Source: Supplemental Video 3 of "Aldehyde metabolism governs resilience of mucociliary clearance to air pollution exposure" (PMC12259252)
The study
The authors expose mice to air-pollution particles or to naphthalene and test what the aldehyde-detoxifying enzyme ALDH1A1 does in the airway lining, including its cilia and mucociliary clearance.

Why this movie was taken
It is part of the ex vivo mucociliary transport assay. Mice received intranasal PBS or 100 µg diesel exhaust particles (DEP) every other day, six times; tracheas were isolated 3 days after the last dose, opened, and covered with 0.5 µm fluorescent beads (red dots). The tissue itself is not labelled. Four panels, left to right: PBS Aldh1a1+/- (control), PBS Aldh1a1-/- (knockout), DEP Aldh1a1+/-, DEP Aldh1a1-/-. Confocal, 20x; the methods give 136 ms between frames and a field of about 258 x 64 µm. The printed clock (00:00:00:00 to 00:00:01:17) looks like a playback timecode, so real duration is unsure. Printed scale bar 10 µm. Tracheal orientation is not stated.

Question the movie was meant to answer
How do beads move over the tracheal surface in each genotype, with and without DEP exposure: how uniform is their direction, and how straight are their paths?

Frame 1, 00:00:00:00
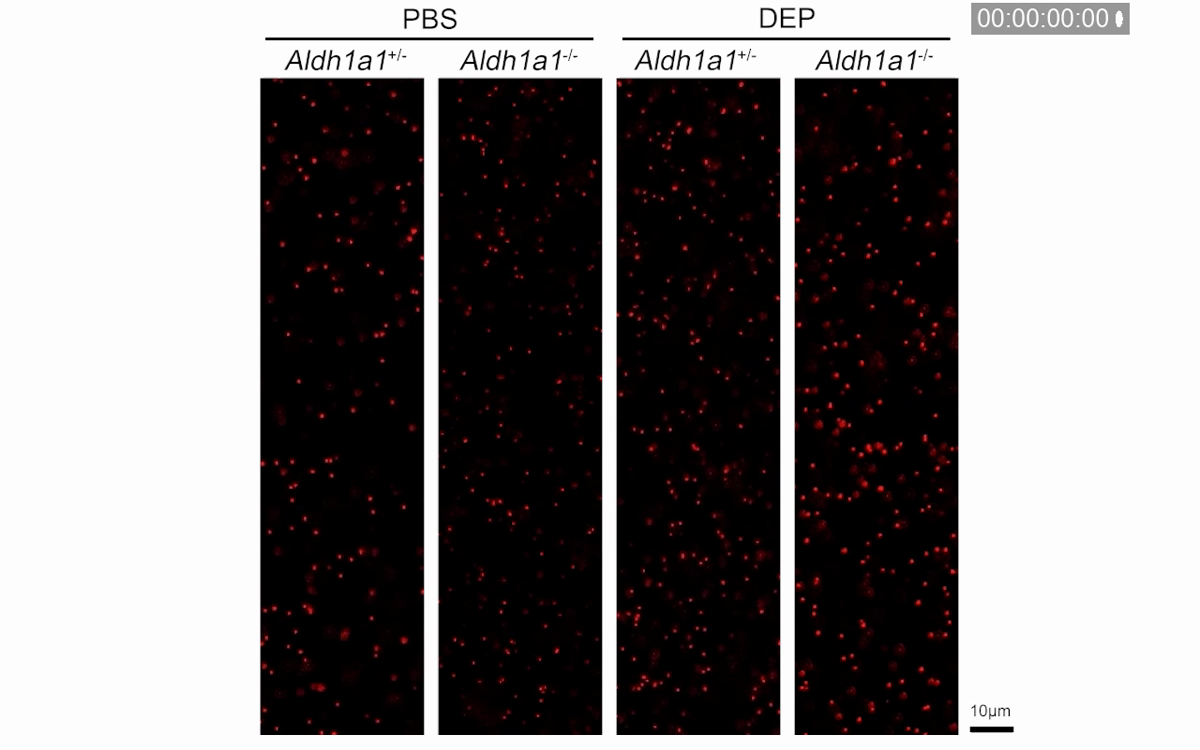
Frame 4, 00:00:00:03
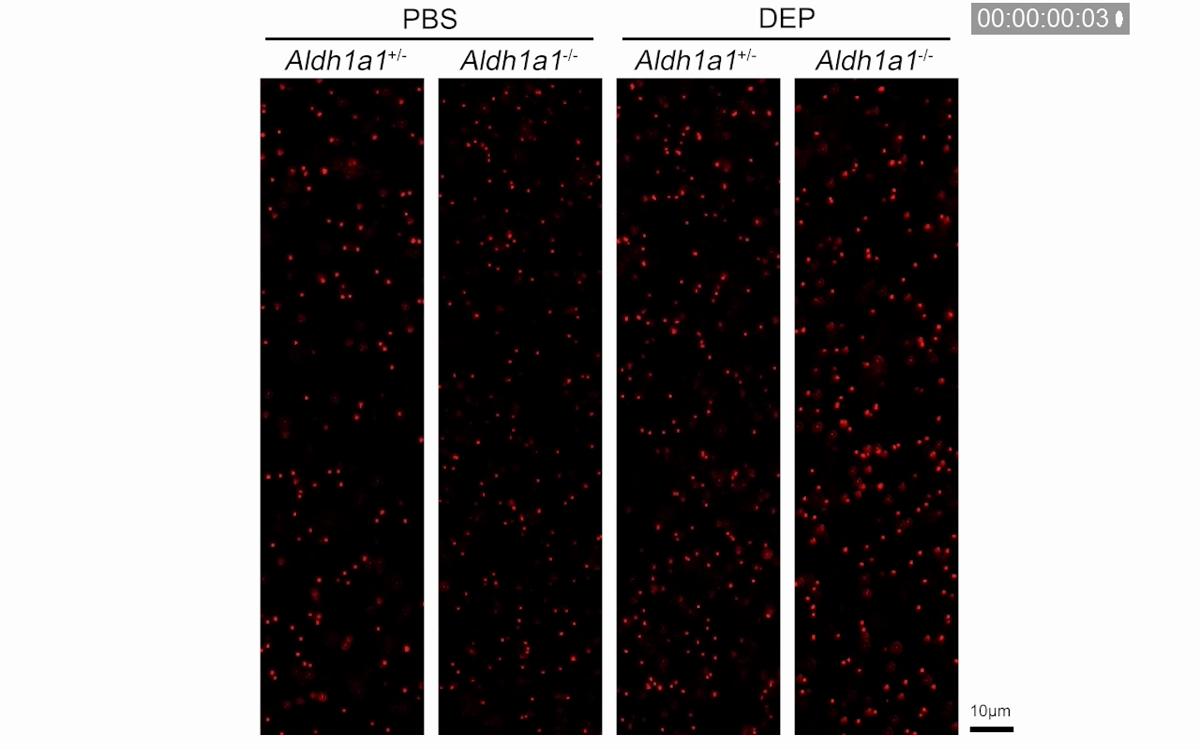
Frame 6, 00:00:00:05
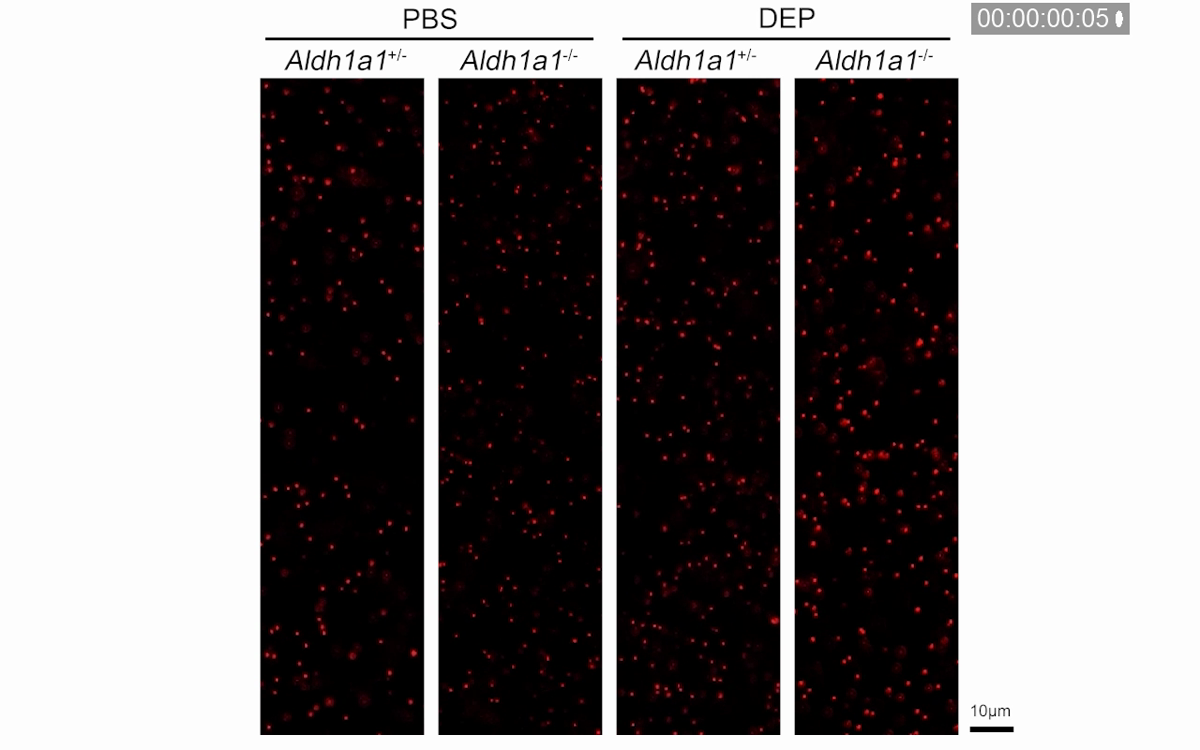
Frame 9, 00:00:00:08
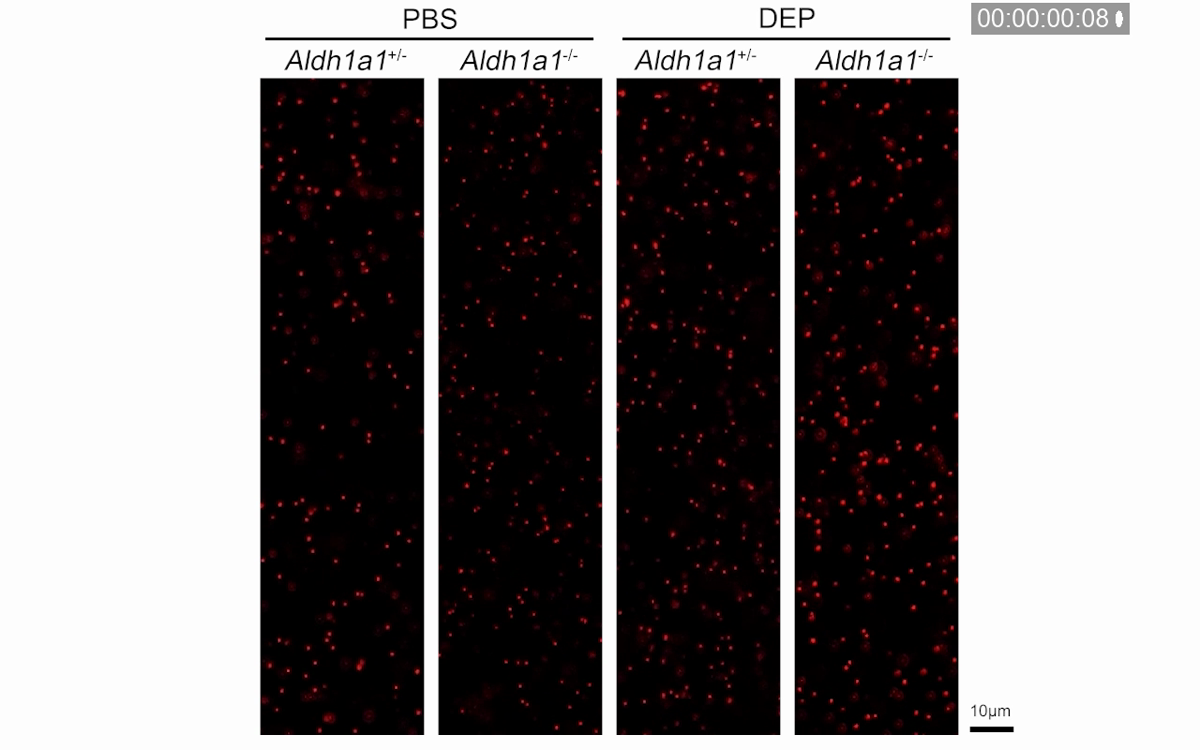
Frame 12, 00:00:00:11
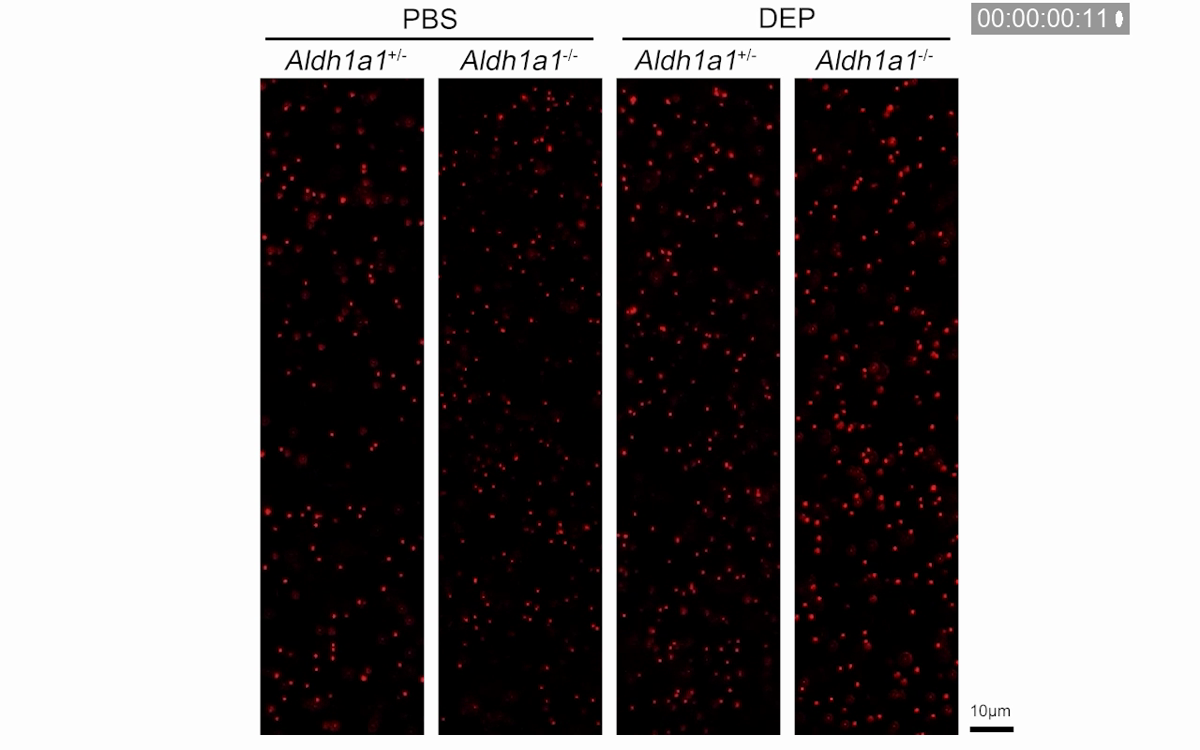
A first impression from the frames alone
Disordered, crooked bead paths in the exposed knockout may come from weak flow plus ordinary diffusion, not from disordered cilia. Frames and notes: single-interval headings scatter and net travel is only about half of path length in the DEP knockout, against 92 to 94% in the other panels. The random scatter around the local flow has about the same size in all four panels, and adding it to a drift about a fifth of control nearly reproduces the lost straightness. Established knowledge: a 0.5 µm bead diffuses visibly in watery fluid, so straightness and heading spread depend on the ratio of flow to diffusion. Inference: direction and straightness scores here are not independent of speed, so a loss of ciliary alignment cannot be read from them. The defect could be mainly one of thrust.

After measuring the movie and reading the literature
Crooked bead paths come from slow flow
In one recording of a pollution-exposed airway lacking the enzyme ALDH1A1, beads look disordered because the fluid moves about a fifth as fast as in the control and ordinary thermal jiggling takes over their paths, although the paper's other mice show that flow direction can also be disturbed.

Airway cilia push fluid along the trachea, and small beads show where it goes. On the DEP-exposed Aldh1a1 knockout the beads wander; in the other three panels they run in parallel. Do cilia pull in different directions, or only weakly?

First, the limits. There is one DEP knockout recording, no speed in the paper's plots, and no larger-bead or stroke-direction data. The paper's own Supplemental Fig 5A also contradicts a general 'it is only speed' account: at 28 and 42 days after naphthalene, knockouts have nearly normal linearity but low uniformity. One slow drift predicts 0.95 and 0.93, not about 0.68. Direction is truly disturbed there.

In this recording the observation holds. After correcting an uneven frame cadence shared by all bead videos, drift is 0.46 px per step against 2.10 in the PBS control. Jitter is alike in all four panels (1.17-1.29 px) and grows linearly, as diffusion does. It matches a 0.5 um bead in water if the Methods field is right, but only a third of that with the printed bar.

Slow drift plus diffusion reproduces the knockout scores, 0.54 and 0.77; both inputs come from the same tracks, so this is a consistency check. Slowing the flow field of each panel to the knockout's speed gives similar scores in 12 of 12 panels, 0.52-0.58 and 0.66-0.79. Adding control drift to knockout tracks gives 0.93/0.99, and longer sampling straightens them as predicted. The stated refutation fails: time-averaged flow is coherent (0.99), with direction scatter equal to sampling error, and planted disorder is detected. A small non-uniformity remains: chi2/df 2.1, above 14 of 14 simulated uniform flows.

Slow drift with normal jitter recurs in 3 of 3 poorly transporting panels, and 9 of 9 others are faster. But 2 of those 3, both naphthalene, also have patches where flow turns, so coherent weak flow is seen in 1 of 3.

Why flow is weak is untested. Flow above the tissue averages over cells, so misaligned neighbours could cancel. The paper describes disorganised cilia, less ciliated surface and shorter cilia. 'Not from disordered cilia' is not shown.

The rule itself is known for drift diffusion (PMC4439174), and a similar tracheal assay reports speed beside direction (PMC8008965). New is its measured demonstration in this recording. The clearance defect stands; reporting bead speed beside both scores would separate its parts.

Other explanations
1. Regional misalignment steering beads differently. In this movie: coherence 0.99, angle scatter equal to error; 5% as main cause (small residual, chi2/df 2.1). Across the paper's mice: likely a real contributor, 75%, given Supplemental Fig 5A, published uniformity below the one-drift curve and two patchy naphthalene panels.

2. Cell-scale misalignment cancelling to weak net flow. Not excluded. For: text describes disorganised cilia after DEP; Fig 2E shows uneven cilia in the DEP knockout section. Against: basal-body arrangement appears similar in cultured, naphthalene-treated cells (text, Fig 4G), which does not measure stroke direction. About 35% as a contributor.

3. Focal height, contact or preparation quality. Tissue unlabelled, one recording; 20% as the reason this panel is slow. Fig 5B plots no speed, so it cannot settle this.

4. Tracking or cadence artefact. Cadence is shared by all panels and corrected; 2%.

5. Stuck beads or thick mucus. Jitter and MSD match the other panels; 2%.

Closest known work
Nearest: PMC4439174 (opened, passages). Same principle: for drift diffusion, more observation time is needed as diffusion rises or drift falls, and tortuosity depends on sampling interval. Cell migration, no cilia.

PMC8008965 (opened, passages): nNOS-knockout mouse trachea, beads scored for velocity, path deviation and vector coordination, with beat frequency. Same assay type, with speed reported. No attribution of path deviation to Brownian motion in the passages read.

PMC5510807 (opened): micro-bead ciliary flow index, straight trajectories only. PMC12779159 (opened): simulated ciliary density and transport.

Left as new: the measured demonstration for this recording that speed alone carries both scores. PMC7590254, PMC5510810, PMC6170422 and PMC11870595 were seen in search results only.

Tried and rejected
Detection crop including the white title band gave false zero shifts; redone. Equal frame spacing rejected after finding the cadence. Single-vector drift swap replaced by scaling each local field. Reading '1 second' tracks as real time rejected: it would need D of 1.9-6.5 um2/s, above water. Equal net displacement was not used, because the drift-to-jitter ratio still depends on the square root of speed. My first reading, that published scores mostly report speed, was rejected after Supplemental Fig 5A. Video 1 brightness fluctuation (SD/mean 0.155 control, 0.047 KO) is not used as proof of weaker beating: the two fields differ in contrast and focus, and it is one field each. Six searches (25, 26, 27, 30, 31, 38), five on cilia and beads, found no paper making this point for airway beads.

